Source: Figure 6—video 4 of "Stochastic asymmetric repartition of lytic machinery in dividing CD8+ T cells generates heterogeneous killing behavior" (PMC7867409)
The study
The authors stimulate CD8+ T cells from human blood, and cytotoxic T cell clones, and use imaging flow cytometry, confocal microscopy, live imaging and modelling to ask how the components used to kill target cells are shared out when a cell divides.

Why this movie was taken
It is one of several live recordings of vesicles during division. Cells stimulated for 72 h were sorted in G2/M by DNA content and placed in 100 µm microwells at 37°C. Blue is Hoechst (DNA); red is LysoTracker Red, which marks acidic late endosomal/lysosomal vesicles, of which lytic granules are an important fraction. The grey background is probably transmitted light (not stated). It is a single-panel 3D Imaris reconstruction of time-lapse confocal z-stacks. Several cells are in view; the paper does not say which one to follow. The printed clock (h:min:s) runs from 0:00:00 to 1:38:52. Scale bar 3 µm.

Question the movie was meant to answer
Where are the LysoTracker-labelled vesicles before, during and after division, and how are they shared between the two daughter cells?

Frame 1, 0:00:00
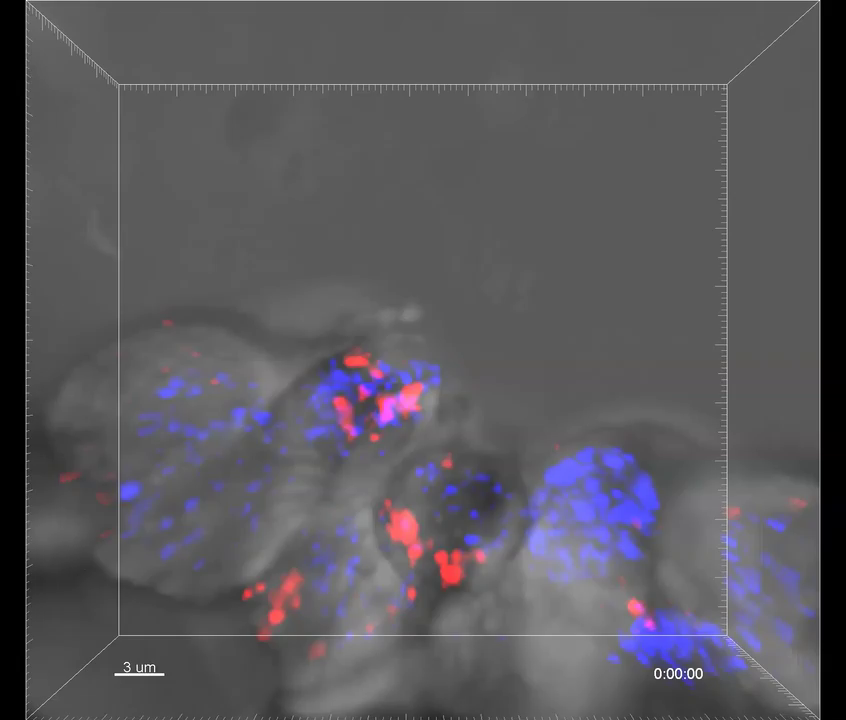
These are activated human CD8+ T cells, which kill by releasing perforin and granzymes from lytic granules, a class of acidic lysosome-related organelle. LysoTracker accumulates in acidic compartments, so it reports these granules together with other late endosomes and lysosomes. In interphase T cells, motors on microtubules commonly gather such vesicles near the centrosome. At mitosis the microtubules are rebuilt into a spindle, and each vesicle must end up in one daughter or the other. The movie asks whether that sharing is even, which would affect how well armed each daughter starts out.

The cells were sorted with replicated DNA, and at this point none shows a clear metaphase plate or a cleavage furrow, so they are probably in G2 or just entering mitosis. The patchy Hoechst signal cannot settle the stage, since weak staining and thresholding could also break up a nucleus. Vesicle load already differs between neighbours: the strongly Hoechst-stained cell has almost no LysoTracker signal, while the round central cell holds several large clusters. Those clusters lie mostly along one side of its periphery, outside the sparse Hoechst region, perhaps near its centrosome, which is unlabelled. In the cell above it, vesicles are scattered among the DNA signal, where overlap probably reflects projection through depth. Any imbalance between daughters must therefore be judged against this uneven starting point.

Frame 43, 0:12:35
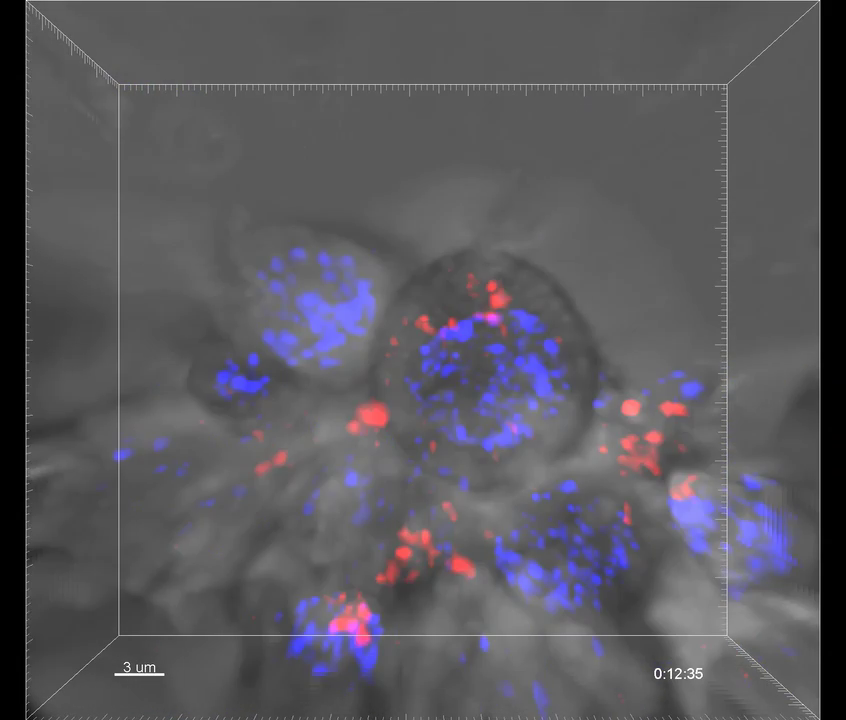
These T cells are still mostly in interphase and moving: neighbours crawl past each other within minutes, and no metaphase plate or furrow has formed. In the small cell above the original central one, the vesicles shift to the side of the DNA facing the cell cluster. By about 5 to 7 min the nucleus has stretched out, with vesicles still beside its inner end. Crawling T cells elsewhere carry the centrosome and lytic granules behind the nucleus, so this is probably the same arrangement.

The central cell gathers its separate clusters into one compact mass by 1:48 and keeps it until about 7 min, as expected if dynein draws vesicles toward the centrosome; after that I cannot follow it with confidence.

A large round cell, probably the one first seen at the left, now has small vesicles mainly in the cytoplasm on one side of its broad DNA region. Its rounding could mean mitosis is near, but the sparse Hoechst centre does not establish chromosome condensation.

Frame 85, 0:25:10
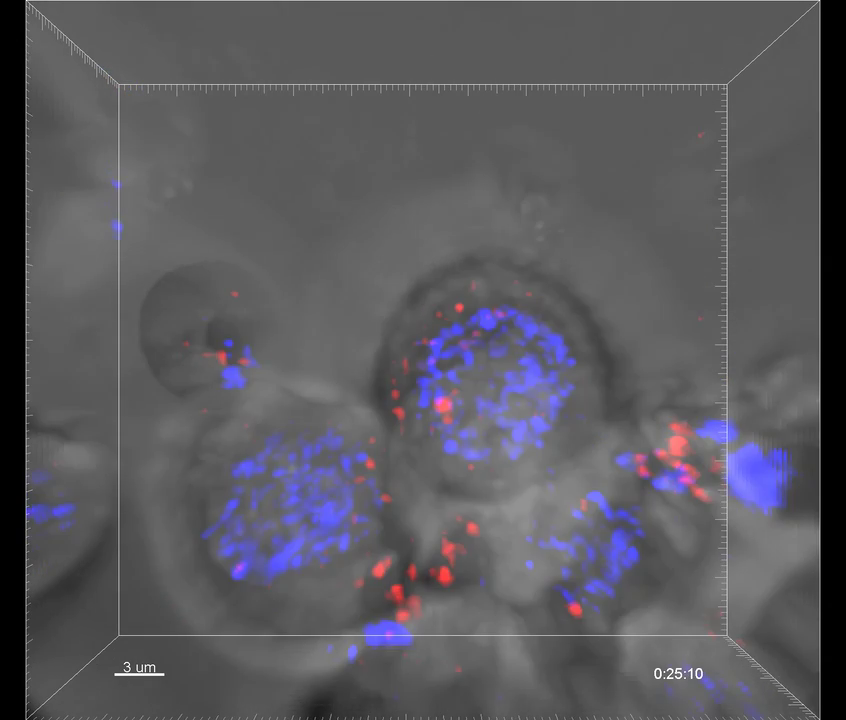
The large round T cell stays put and rounded while its neighbours keep crawling, and its acidic vesicles lose their one-sided grouping. They form a cap over one side of the DNA until about 14 min. By 16 min some lie on the opposite flank, and by 18 min they are scattered across and around the DNA region. A brighter cluster appears toward one side at 20 to 23 min, but at 25 min small vesicles line the other flank. This could reflect centrosome separation and loosening of the interphase microtubule array in late G2 or prophase; cell rotation could also move them. The DNA region stays broad, with no metaphase plate or furrow.

The motile neighbours keep their vesicles polarised. At 20 min one carries a cluster on the side of its DNA facing the group as it moves away, and elsewhere vesicles form a chain several micrometres long, probably in a crawling cell's tail. By 23 min a second large, round cell with broad DNA sits beside the first, with few vesicles, mostly near the shared border.

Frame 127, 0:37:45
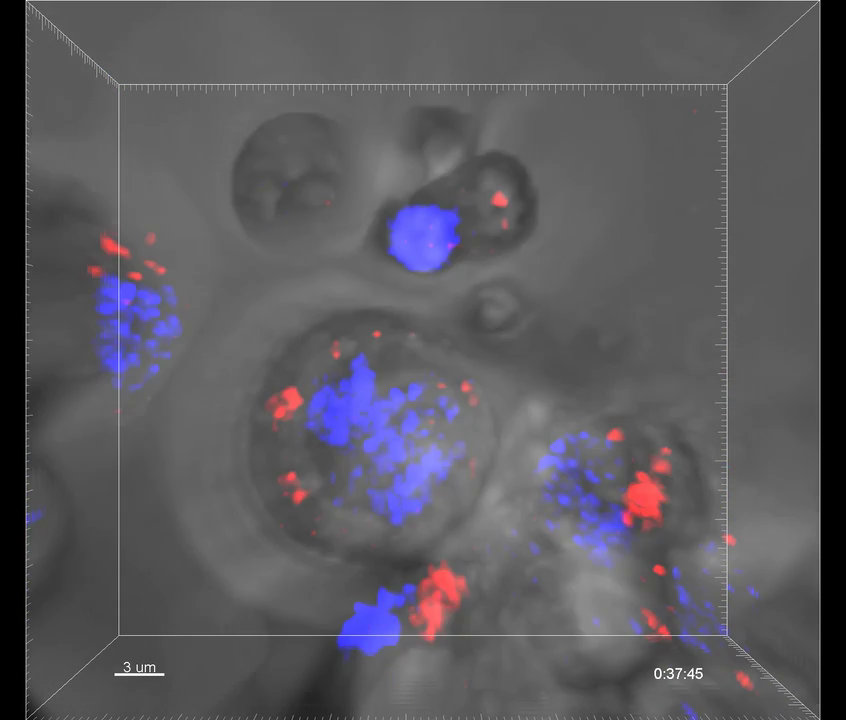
The large round T cell enters mitosis, probably between 32 and 34 min. Until about 30 min its Hoechst signal is still a broad, nucleus-shaped disc of fine patches. By 32 min the DNA has merged into coarser clumps, as expected of condensing prophase chromosomes. By 34 min it has drawn into a smaller, irregular mass with no smooth nuclear outline, which it keeps as a lobed shape to 38 min. This suggests nuclear envelope breakdown and prometaphase, although the envelope is unlabelled. The cell group turns as a whole by roughly 60° between 32 and 34 min, and the same turn carries the large cell to its new place, so its identity is likely.

Its acidic vesicles change place in the same step. They gather briefly over the middle of the DNA at 27 min, then spread, and most still overlie the DNA region at 32 min. From 34 min nearly all lie outside it at the cell periphery, in two or three clusters mostly on one flank and small dots elsewhere. The forming spindle and chromosomes probably exclude them. With no division axis visible, this asymmetry does not yet predict unequal inheritance.

By contrast, a smaller neighbour gathers its vesicles into one large mass beside its DNA from about 29 min and keeps it, consistent with interphase clustering at the centrosome. A small, blebbed cell beside the mitotic one shows a single dense DNA ball at 36 to 38 min, which suggests apoptosis.

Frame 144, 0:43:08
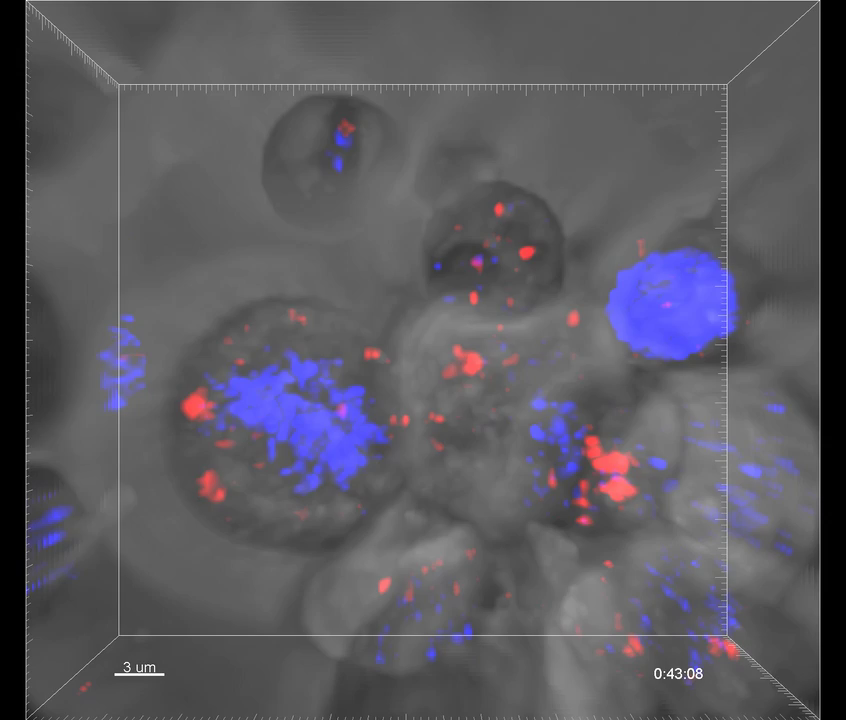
The large T cell now looks clearly mitotic: its chromosomes are probably congressing toward a spindle equator. Its lobed DNA mass becomes a rough oblique band by 41 min, and by 43 min that band is denser, with ragged edges that probably include projecting chromosome arms. This strengthens the prometaphase reading, though the band is still too broad and irregular to call a metaphase plate. At 39:33 the DNA seems to form two patches, but it is continuous again at 41:21, so this was not anaphase.

The acidic vesicles stay mostly outside the chromosomes. Two clusters persist on the same flank, one near an end of the band and one to its side, with small vesicles elsewhere around the periphery. If the band becomes the plate, division should run across it, so a cluster near its end could still go to either daughter.

The smaller neighbour keeps its large vesicle mass beside its DNA, although the mass breaks into lobes, consistent with a persisting interphase centrosomal grouping.

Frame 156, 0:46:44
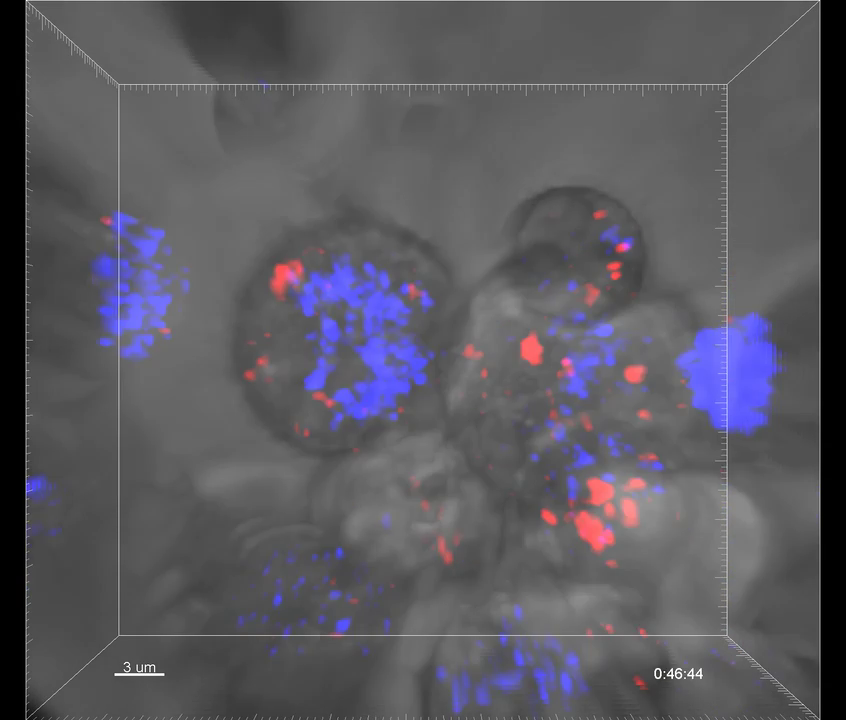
The large mitotic T cell is probably still in prometaphase, its chromosomes now arranged as a ring around the forming spindle. The oblique DNA band broadens and develops a small gap by 44:56. By 46:44 the DNA is a ragged ring around a clear centre, open or thin on one side. In other dividing cells, prometaphase chromosomes often form such a ring around the spindle, so we may be looking partly down the spindle axis after the spindle or whole cell rotated. Patchy Hoechst could exaggerate the hole. The band's orientation therefore no longer predicts the division axis.

The acidic vesicles remain mostly outside the chromosomes and are still most abundant on the same flank, but their clusters change. The one nearest the DNA is smaller and scattered at 44:56, and a larger one lies there at 46:44, while the other is reduced to small spots. They may be regrouping, or rotating with the cell.

The smaller neighbour's large vesicle mass splits into several clumps but stays beside its DNA.

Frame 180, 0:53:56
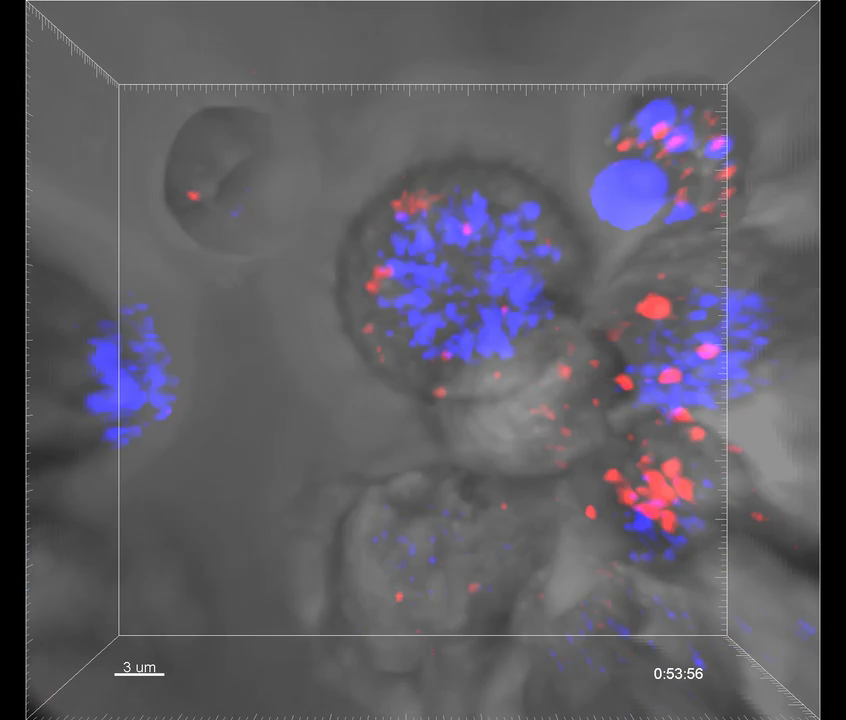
The large T cell is still in prometaphase or approaching metaphase, and its chromosomes now probably form a rosette seen nearly end-on. Its DNA changes from an open, C-shaped ring to a fuller, round array by 52 min, and by 54 min chromosome arms seem to project outward around a thinner centre. This strengthens the ring reading. The spindle axis would then run roughly through the depth of the view, so this view cannot assign vesicles to either half of the cell. There is still no anaphase, about 20 min after mitosis became likely.

LysoTracker vesicles persist in two peripheral clusters on the same flank, the larger becoming more diffuse, with few over the chromosomes. This fits continued exclusion by the chromosomes and spindle rather than regathering.

A small round cell nearby, probably the blebbed one seen earlier, shows smooth, dense DNA balls at 50 and 54 min, suggesting apoptotic fragmentation rather than mitosis. These are largely missing at 52 min, probably because they left the imaged depth. The smaller interphase neighbour keeps its clumped vesicles beside its DNA.

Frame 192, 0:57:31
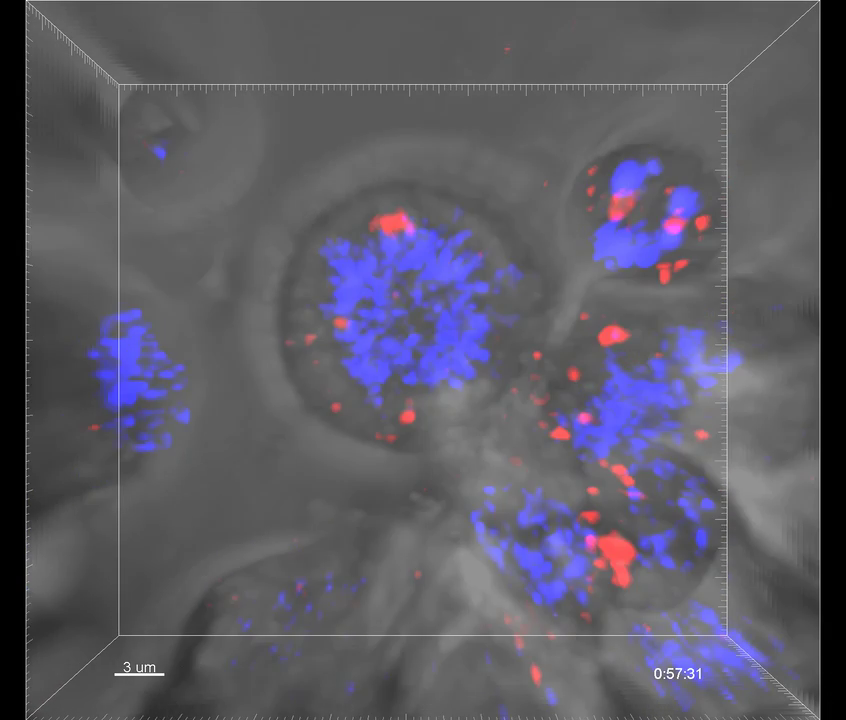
The large T cell remains before anaphase, about 23 min after mitosis became likely. Its chromosomes keep their rosette with a thinner centre and look more closely packed by 57:31, consistent with continued congression. If the view is along the spindle, a metaphase plate could look similar. Some chromosomes may still be unaligned, and the spindle checkpoint would then hold off anaphase.

Its acidic vesicles stay outside the chromosomes, but their grouping is fluid. The diffuse cluster becomes a small ring-like group at 55:43 and a compact mass against the rosette's edge by 57:31, while the second cluster shrinks to scattered spots. Small vesicles also lie at the opposite periphery, so neither side holds them all.

The smaller neighbour's vesicle mass now lies between two DNA patches. This is probably not division: its DNA formed no plate, and the second patch probably belongs to an adjacent cell. The suspected apoptotic cell still has dense DNA clumps, now irregular, among many acidic vesicles.

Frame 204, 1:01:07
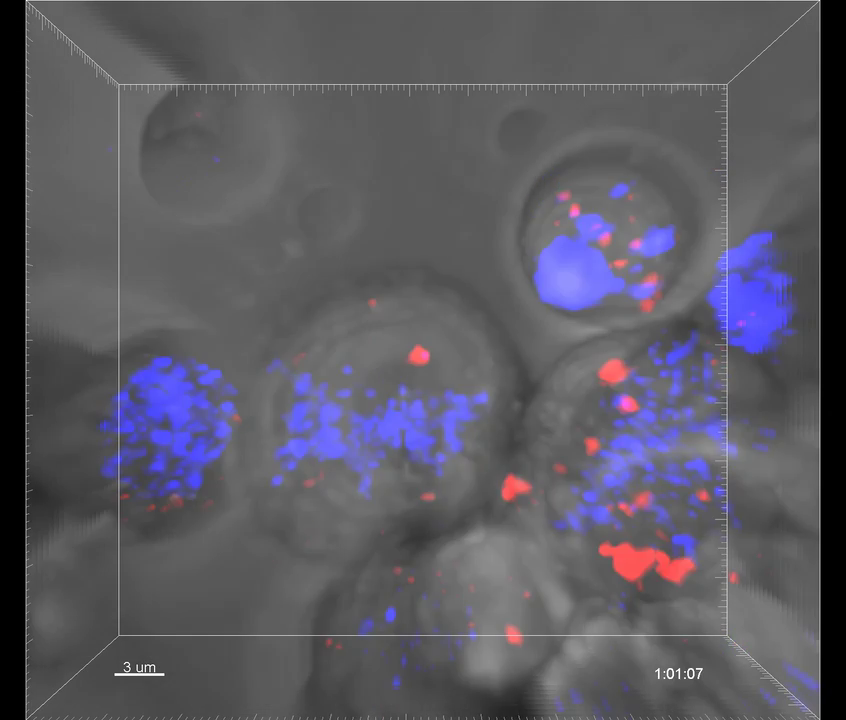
The large T cell has probably reached late prometaphase or metaphase, and its spindle has turned so that the chromosomes are now seen closer to edge-on. The rosette opens on one side by 59:19 and becomes a ragged band across the cell by 1:01:07. This supports the earlier end-on reading, since tilting a disc of chromosomes by spindle or whole-cell rotation would give a band. Weak Hoechst signal could have hidden part of the array, however. The band is a single mass with no furrow, so anaphase has not begun.

If this orientation holds, division would separate the two sides of the band. One compact LysoTracker cluster and a faint spot lie on one side, and a few small, dim vesicles on the other. Both future daughters could inherit some, perhaps unequally, but vesicles can still move before cytokinesis.

The suspected apoptotic cell now has a large, smooth DNA ball beside smaller fragments, strengthening that reading. In the interphase group, the large vesicle mass persists at the edge of the DNA, although cell boundaries there are unclear.

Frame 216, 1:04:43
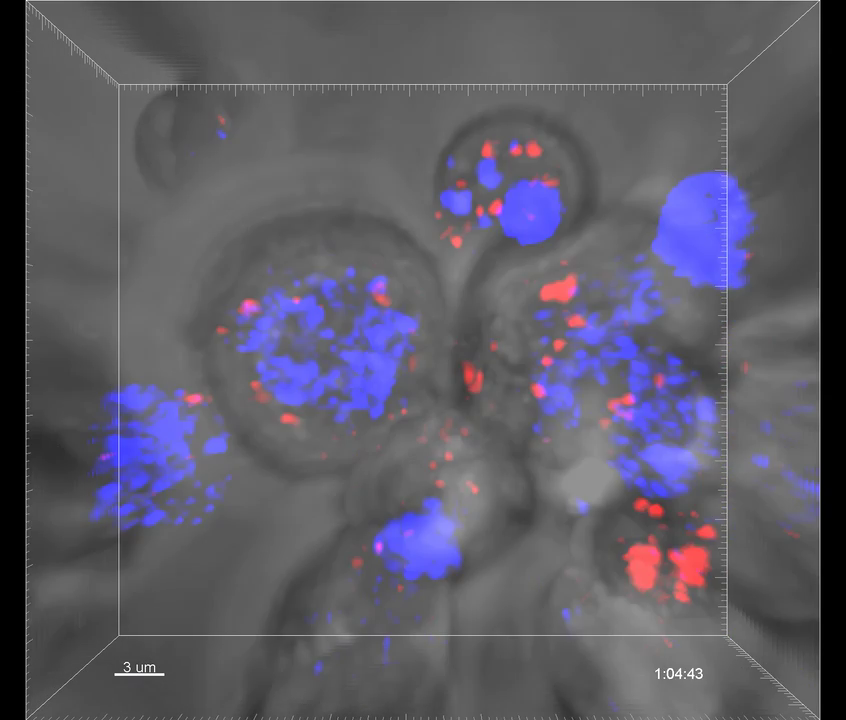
The large T cell still shows no anaphase about 31 min after mitosis became likely, and its spindle has probably turned again. Its chromosomes form a thin, broken band at 1:02:55, then a broad ring around a thinner centre by 1:04:43. A late-prometaphase or metaphase array tilting from edge-on to nearly end-on would look like this. The thin band may be only part of the array caught within the imaged depth, and the cell's shift in position makes its identity likely rather than certain.

Its acidic vesicles now lie as several small groups around most of the ring, so the earlier bias to one flank is no longer evident. They may have dispersed, or the new view may reveal vesicles previously hidden. With the spindle axis again running through the depth, the earlier split across the band cannot predict inheritance.

In the interphase group, the large vesicle mass appears as two clumps beside the DNA, without evidence of division. The suspected apoptotic cell retains smooth DNA balls among many acidic vesicles.

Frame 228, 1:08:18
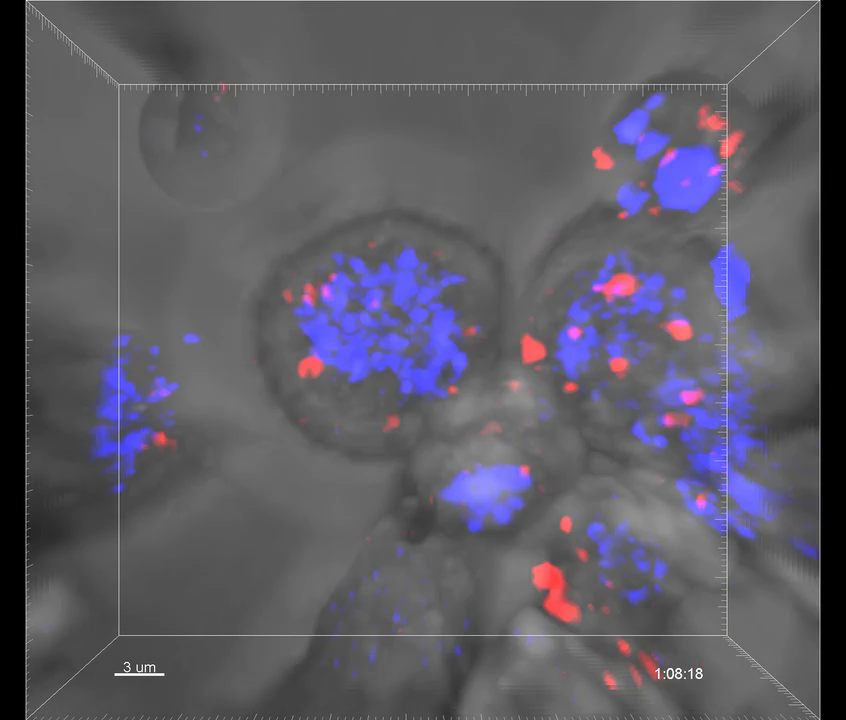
The large T cell is still held before anaphase, about 34 min after mitosis became likely, a delay still within the usual range for mammalian cells. Its chromosomes go from an open ring to a fuller rosette with arms pointing outward by 1:06:30, then a broad, clumpy mass by 1:08:18. This fits a near end-on view of chromosomes still congressing or held at metaphase by the spindle checkpoint; no separation or furrow is visible.

By 1:06:30, its acidic vesicles again form two groups on one flank, and they stay there at 1:08:18, with smaller spots around the rest of the periphery. The earlier loss of this bias was therefore temporary, perhaps because the cell turned. With the spindle axis probably running through the depth, the bias still does not predict inheritance.

The adjacent large round cell has several big vesicle clusters around and over patchy DNA, but no clear plate. In the interphase group, the large vesicle mass lies beside a small DNA region as an elongated cluster, still consistent with centrosomal grouping.

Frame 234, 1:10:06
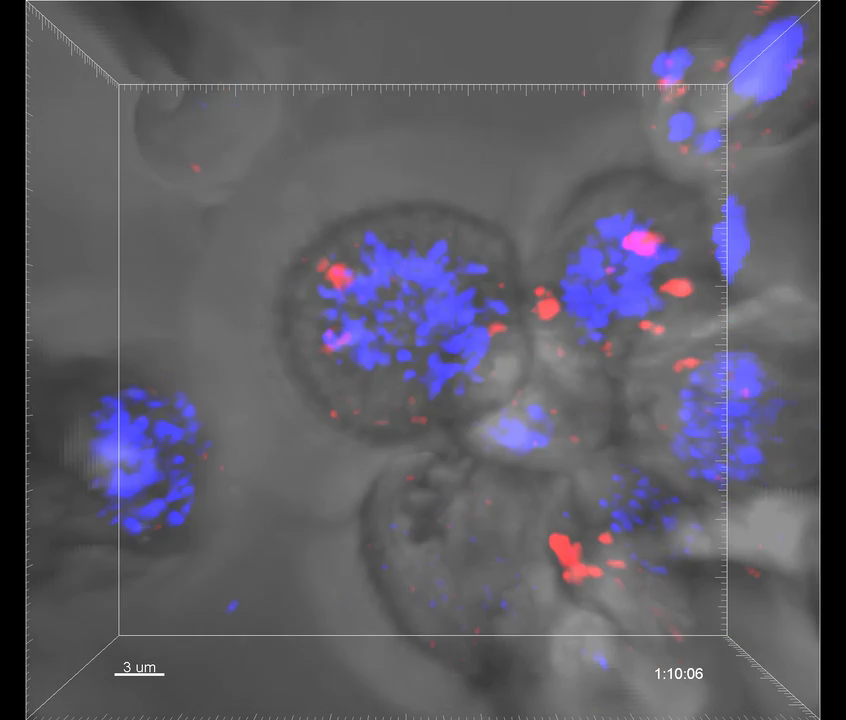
A second T cell, the large round neighbour of the mitotic one, may now be entering mitosis. Its patchy DNA becomes a denser, lobed mass with ragged edges and no smooth nuclear outline, suggesting late prophase or prometaphase. The change appears in a single time step as the cells shift, so a different imaged depth could also explain it. Several large LysoTracker clusters lie around this DNA: one at the border with the first mitotic cell, others on the opposite side, and one overlapping the DNA edge, probably in projection. If this cell divides, its vesicles begin as a few large, dispersed clusters, so where each one goes could strongly affect the share.

The first cell is still before anaphase, about 36 min after mitosis became likely. Its chromosomes form a clearer rosette of radiating arms around a thinner centre, supporting the near end-on reading. Its two vesicle groups stay on the same flank, though the one nearer the DNA shrinks, while small spots remain elsewhere around the periphery.

